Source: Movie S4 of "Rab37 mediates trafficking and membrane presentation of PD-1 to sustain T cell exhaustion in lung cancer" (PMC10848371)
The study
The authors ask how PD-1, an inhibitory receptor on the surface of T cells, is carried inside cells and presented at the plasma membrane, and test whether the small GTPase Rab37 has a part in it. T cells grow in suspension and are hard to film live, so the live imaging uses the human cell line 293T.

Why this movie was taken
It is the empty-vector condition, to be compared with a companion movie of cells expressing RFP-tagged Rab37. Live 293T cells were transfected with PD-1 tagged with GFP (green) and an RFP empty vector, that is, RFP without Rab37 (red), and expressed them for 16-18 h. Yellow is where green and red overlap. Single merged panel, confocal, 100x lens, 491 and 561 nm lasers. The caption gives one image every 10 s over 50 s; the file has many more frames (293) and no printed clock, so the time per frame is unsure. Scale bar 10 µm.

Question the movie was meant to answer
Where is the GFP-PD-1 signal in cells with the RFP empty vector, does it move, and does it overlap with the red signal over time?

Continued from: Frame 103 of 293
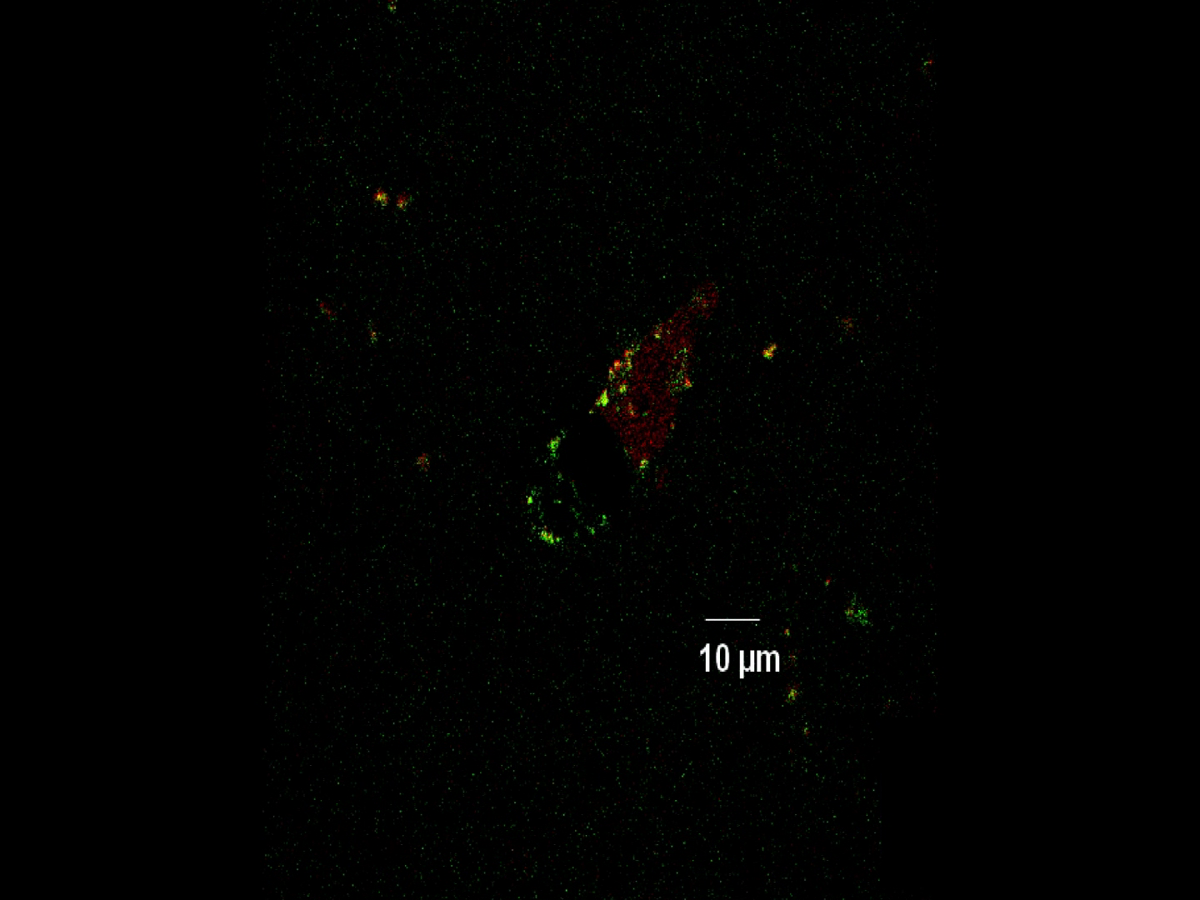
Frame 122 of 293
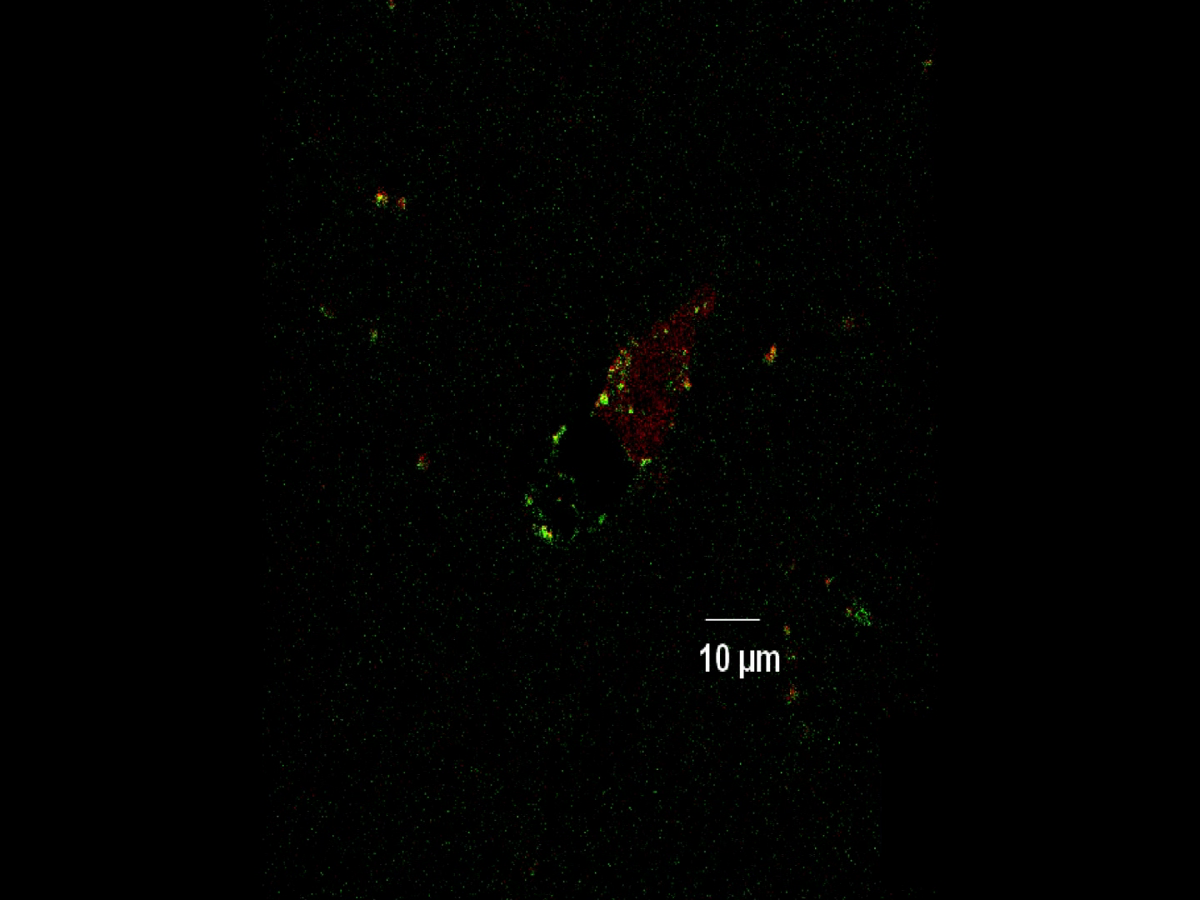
PD-1 is again rearranged locally, with no vesicle crossing either cell. In the RFP-positive cell, a PD-1 spot near the dark area becomes compact and bright midway through the interval and then stays put. A fainter spot sat within about 1 µm of this site before, so this is probably the same structure returning to the plane or gathering more PD-1, rather than a vesicle arriving from afar. Two small puncta become distinct in the knob at the neck of the process only at the end, so PD-1 still reaches this site or is retained there. The main flank and end clusters remain in place.

In the RFP-negative neighbour, the apical clump stretches outward again. The row of puncta along the base tightens into one bright clump near its corner. Since similar changes reversed earlier, jostling vesicles remain likelier than fusion.

RFP stays diffuse. Flank overlap persists but varies from place to place, while an extracellular particle gains RFP-channel signal and changes shape, so these shifts still give no evidence of co-transport.

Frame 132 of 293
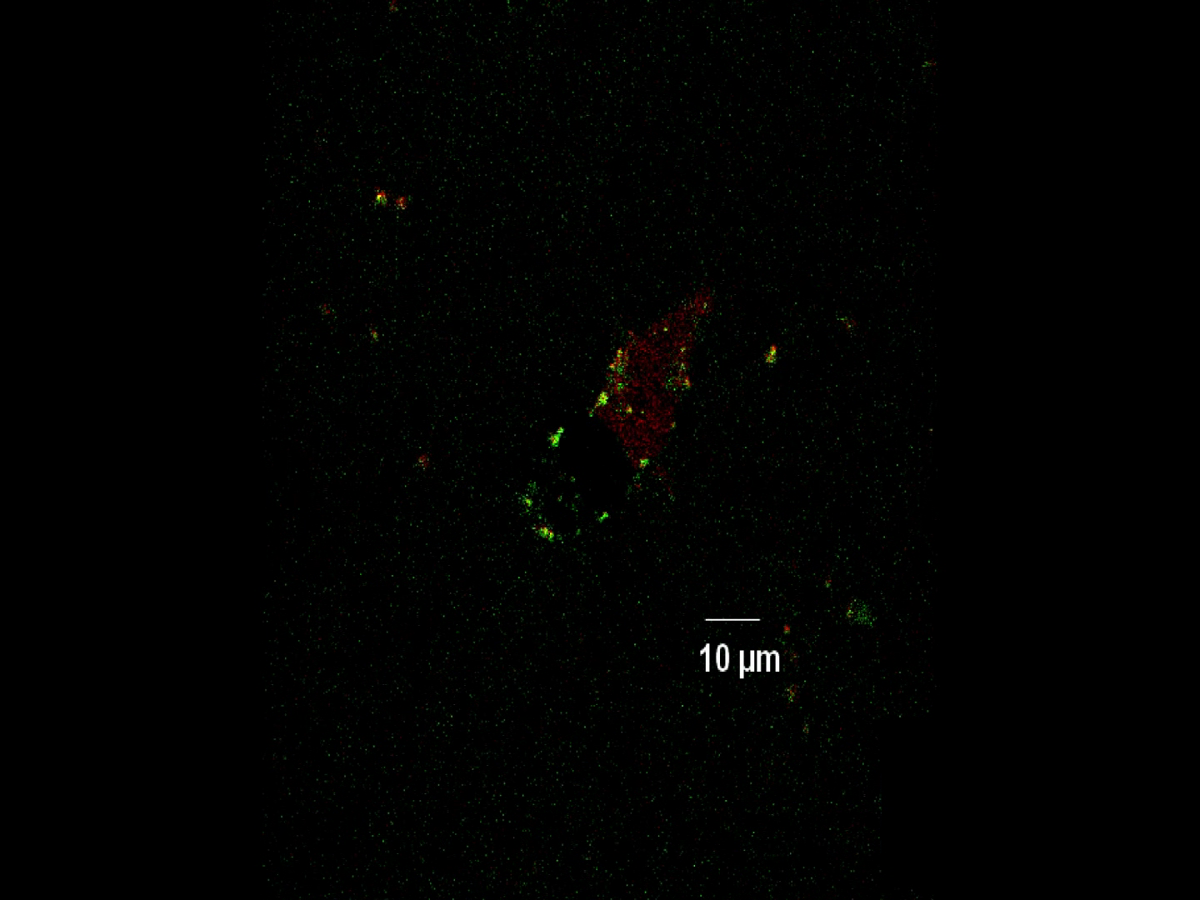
PD-1 becomes denser at the opposite margin of the RFP-positive cell, again without crossing it. A loose patch of weak PD-1 puncta, roughly 4 µm across, already lay just inside the margin cluster; midway through the interval it fills in and nearly doubles its coverage. RFP looks slightly dimmer within it, as might happen if a group of membrane-bound vesicles displaced soluble RFP from the cytoplasm; a fold of the cell edge entering the plane could look the same, and noise could produce so small a dip. No puncta are seen travelling to the patch. The flank group loosens while its main cluster stays anchored, and the spot beside the dark area persists. The puncta in the knob fade, so my suggestion that PD-1 is retained there is weaker.

In the RFP-negative neighbour, the apical clump contracts and brightens, and the faint spot at the far end of the base condenses at about the same time, probably by local regrouping or a shift through the plane.

RFP remains diffuse, with overlap confined to the same few clusters and extracellular particles.

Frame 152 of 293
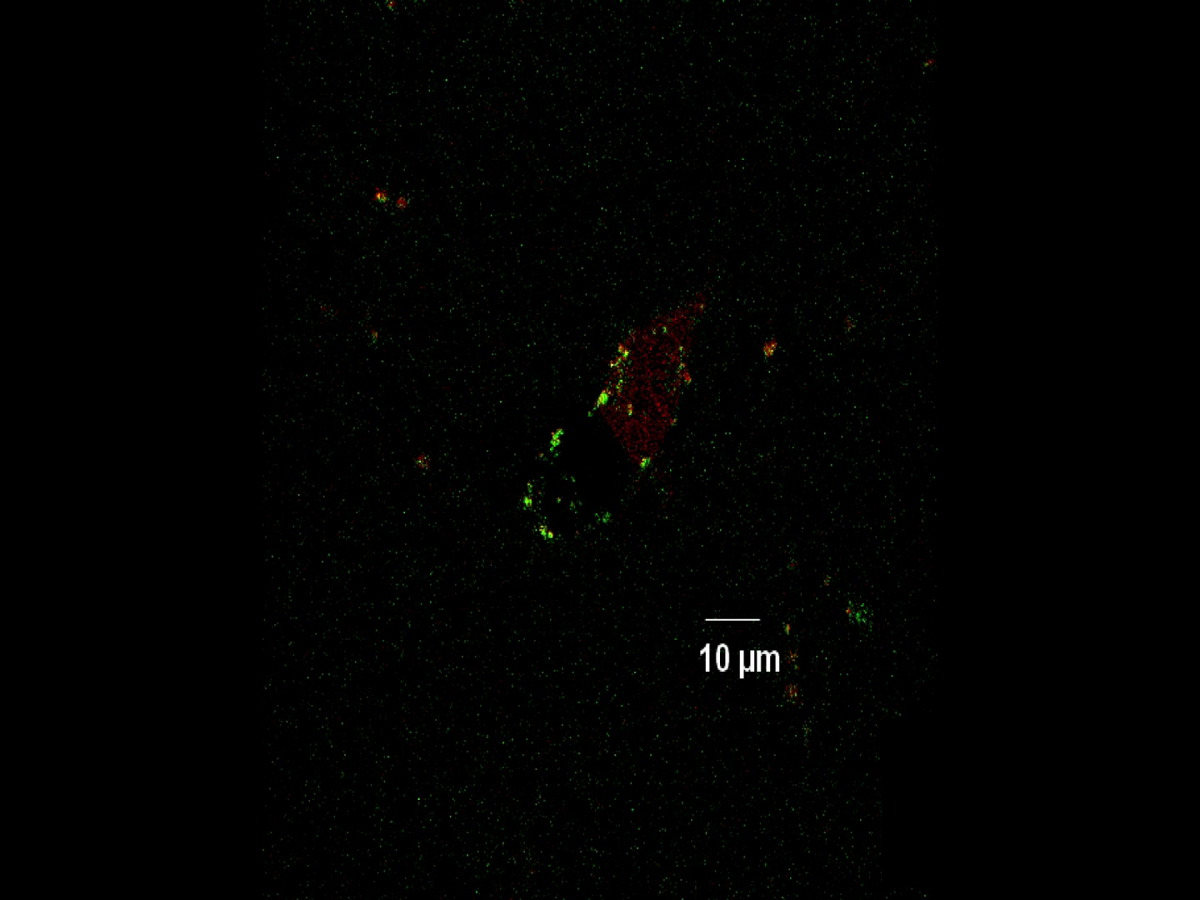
PD-1 regroups along the edges of both cells, still without crossing either one. In the RFP-positive cell, the loose patch inside the opposite margin thins toward the end of the interval, leaving a narrow row of puncta along the edge, and RFP recovers slightly where it was densest. A loose vesicle group spreading out or a membrane fold leaving the plane would do this. On the same margin, a punctum with both signals slides about 1 µm along the edge toward the process. Its two signals move together, but slowly and along the cortex, as a granule or vesicle carried with the cell edge would. The upper flank puncta tighten, while the main flank and end clusters stay anchored.

In the RFP-negative neighbour, the compact spot at the far end of the base loosens early and stays dim. The apical clump stretches into adjoining lobes, and a lateral group condenses, again suggesting local jostling.

The RFP-rich knob narrows and its end draws in by about 1 µm or fades from the plane. RFP stays diffuse. One margin punctum gains RFP-channel signal, but so does an extracellular particle, so this does not indicate recruitment to PD-1 carriers.

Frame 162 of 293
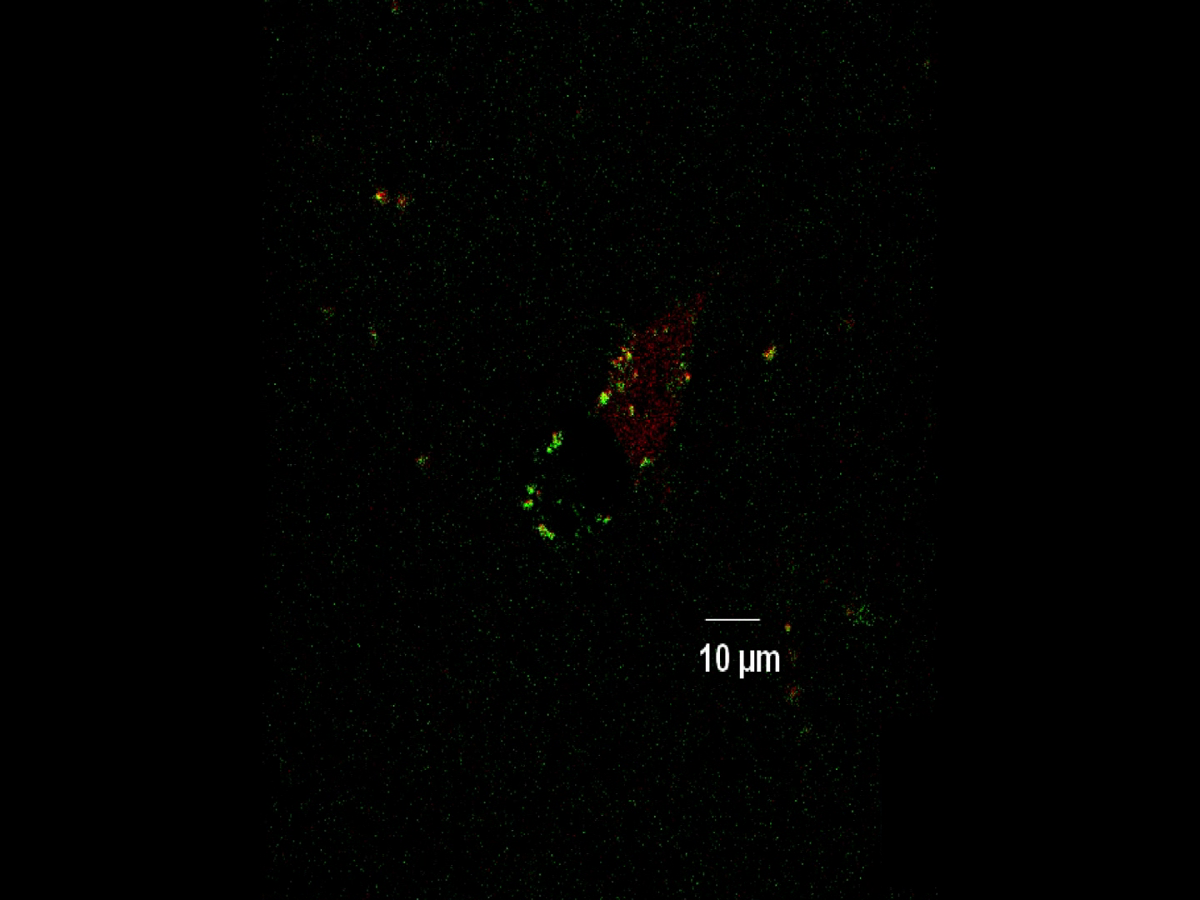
PD-1 regroups again at the edges of both cells without crossing either. In the RFP-positive cell, the loose PD-1 patch just inside the opposite margin fills in a little once more where it had thinned, though less than at its densest, and RFP is slightly lower there again. Its return at the same site suggests a persistent local structure, such as a tethered vesicle group or membrane fold, moving in and out of the plane, but the change is close to the noise. The punctum with both signals beside it continues to slide along the edge toward the process. The upper flank puncta spread slightly inward, while the main flank and end clusters hold their places.

In the RFP-negative neighbour, the lateral group separates into two puncta and the spot at the far end of the base condenses again, once more favouring reversible jostling over fusion.

The knob of the RFP-positive cell tapers but does not clearly shorten. RFP stays diffuse. Some flank puncta gain RFP-channel signal as extracellular particles lose it, so these changes do not show RFP joining PD-1 carriers.

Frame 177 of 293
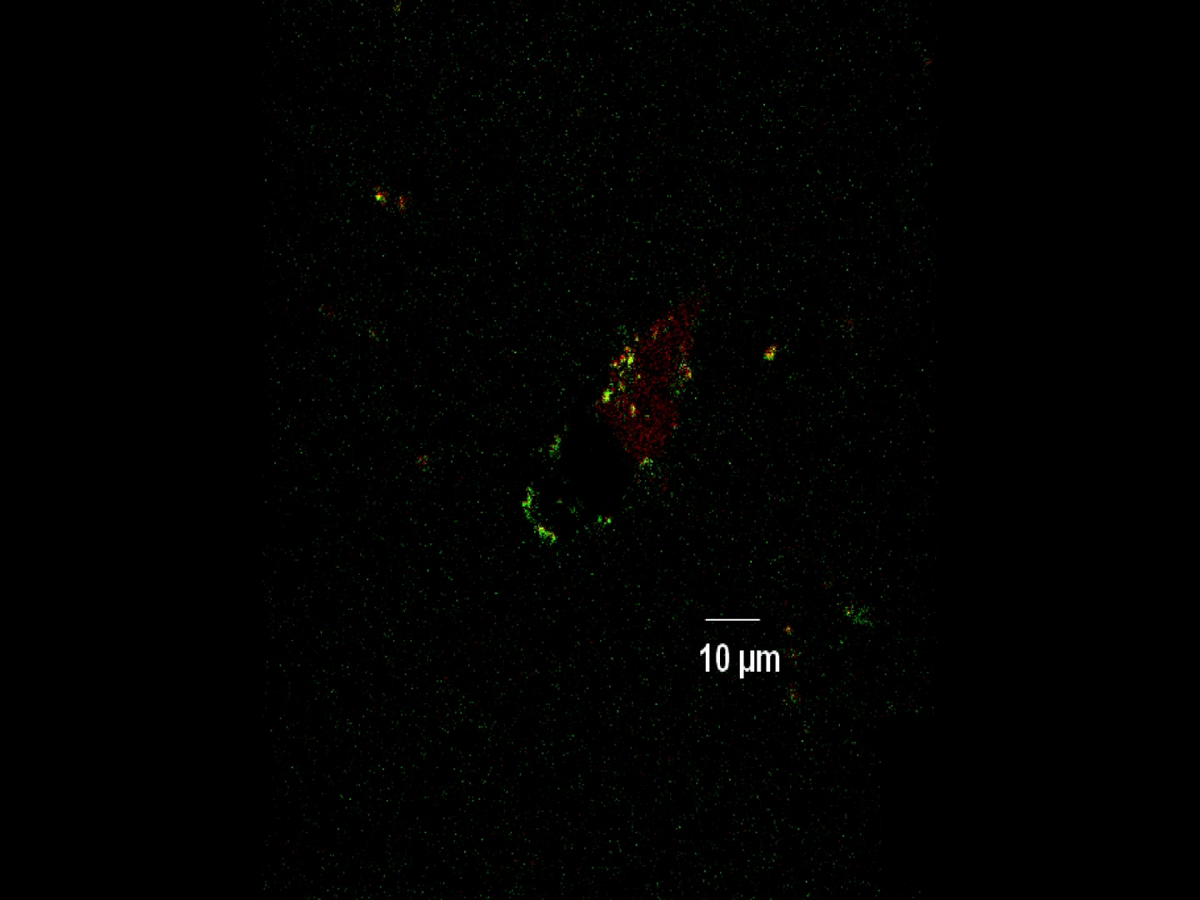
PD-1 becomes more spread out at the edge of the RFP-negative neighbour, still without long-range transport. The apical clump dims and loosens into a faint streak about midway through the interval, while the two lateral puncta broaden and join into a curved band that nearly reaches the basal-corner cluster. Because nothing is seen travelling from apex to side, this is probably vesicles spreading locally along the cortex, or a stretch of edge membrane tilting into the plane, rather than transfer between the clusters.

In the RFP-positive cell, the end cluster also loosens and faint PD-1 scatters just beyond the RFP-filled cytoplasm at about the same time. That signal could lie in a thin edge of this cell or belong to the neighbour. One upper flank punctum brightens, while the main flank cluster and the spot in the body stay anchored. The tip of the knob fades further, consistent with slight retraction or a focal shift, which could also contribute to the near-simultaneous PD-1 changes.

RFP remains diffuse, with overlap at the same clusters.

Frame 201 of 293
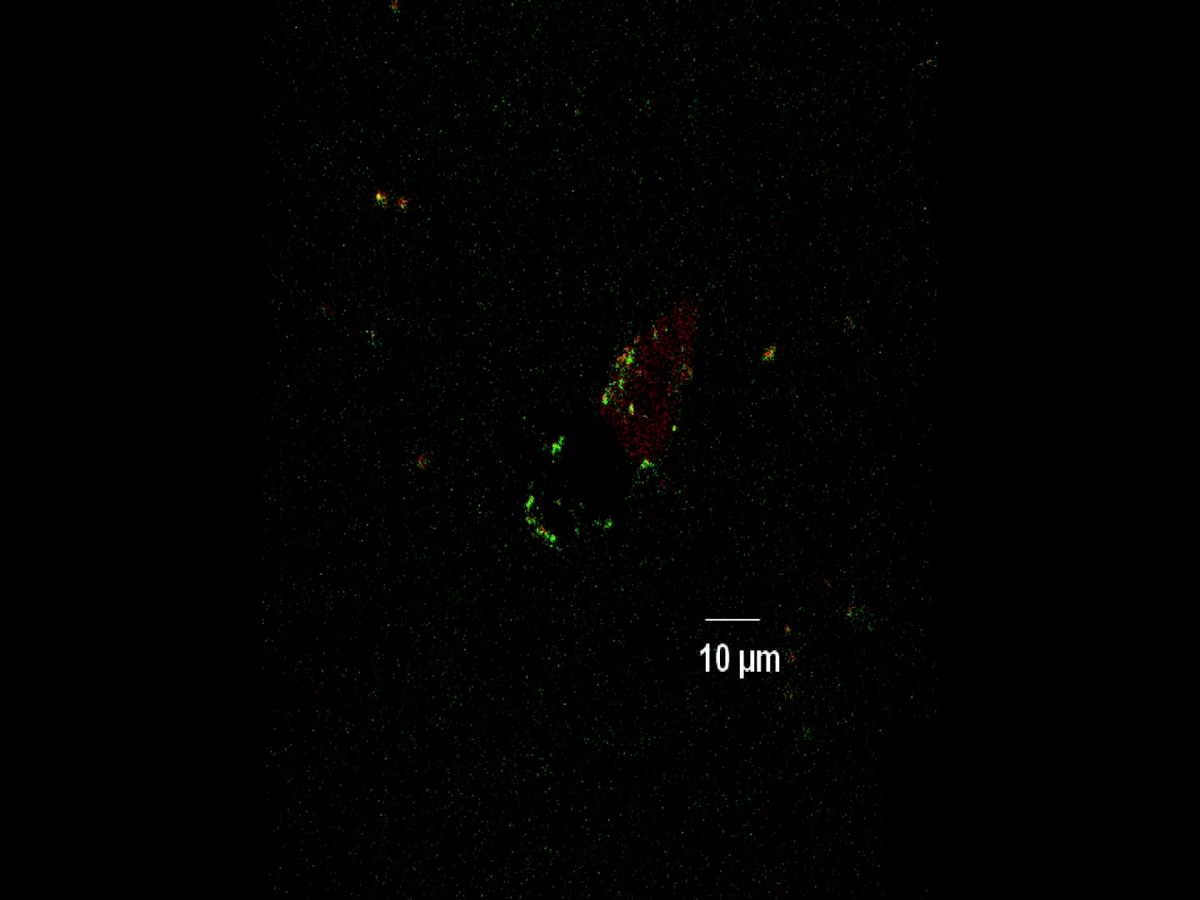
PD-1 becomes more compact at the edge of the RFP-negative neighbour, again by local regrouping. The curved lateral band breaks into separate puncta about midway through the interval, and the apical streak splits in two before gathering into a bright clump. The band's reversal argues against lasting fusion; vesicles jostling near the cortex, or edge membrane tilting out of the plane, fit better.

In the RFP-positive cell, the main flank cluster dims and loosens while staying in place, and PD-1 weakens at the opposite margin. A faint spot lower on that margin brightens in GFP while moving less than 1 µm, as if PD-1 vesicles gather there or enter the plane.

RFP stays diffuse. Flank puncta lose a little of their RFP-channel signal relative to GFP-PD-1, so their apparent overlap varies. In the RFP-negative neighbour, PD-1 puncta carry about half as much RFP-channel signal as GFP with no diffuse RFP at all, which points to bleed-through. Bleed-through added to the diffuse RFP accounts for most of the flank overlap without RFP bound to PD-1 carriers.

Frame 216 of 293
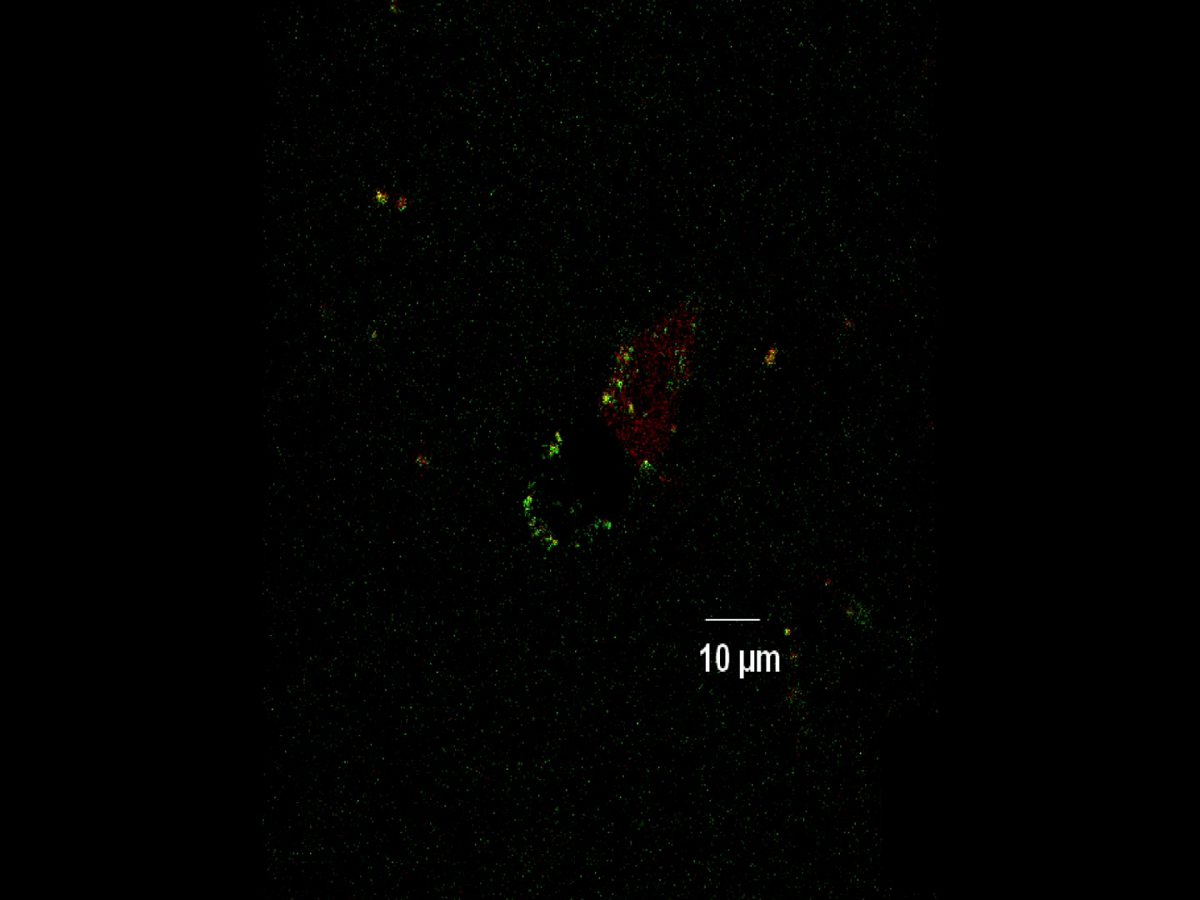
PD-1 gathers again along the margin opposite the flank in the RFP-positive cell, still without crossing the cytoplasm. The loose patch just inside that margin returns from about midway through the interval and is clearer by the end. This recurrence supports a persistent local structure, such as confined vesicles or a membrane fold, moving in and out of the plane. The bright spot lower on the margin loses its GFP signal, so any gathering of vesicles there was transient. The main flank cluster regains brightness in place while the upper flank group weakens, and the spot in the body stays put.

In the RFP-negative neighbour, the lateral puncta rejoin into a dimmer curved band and the apical clump lengthens, then splits in two, again suggesting reversible jostling.

RFP stays diffuse. The main flank cluster regains overlap, but red also appears within the apical PD-1 of the neighbour, which shows no diffuse RFP. Noise, autofluorescence or bleed-through therefore remains likelier than RFP joining PD-1 carriers.

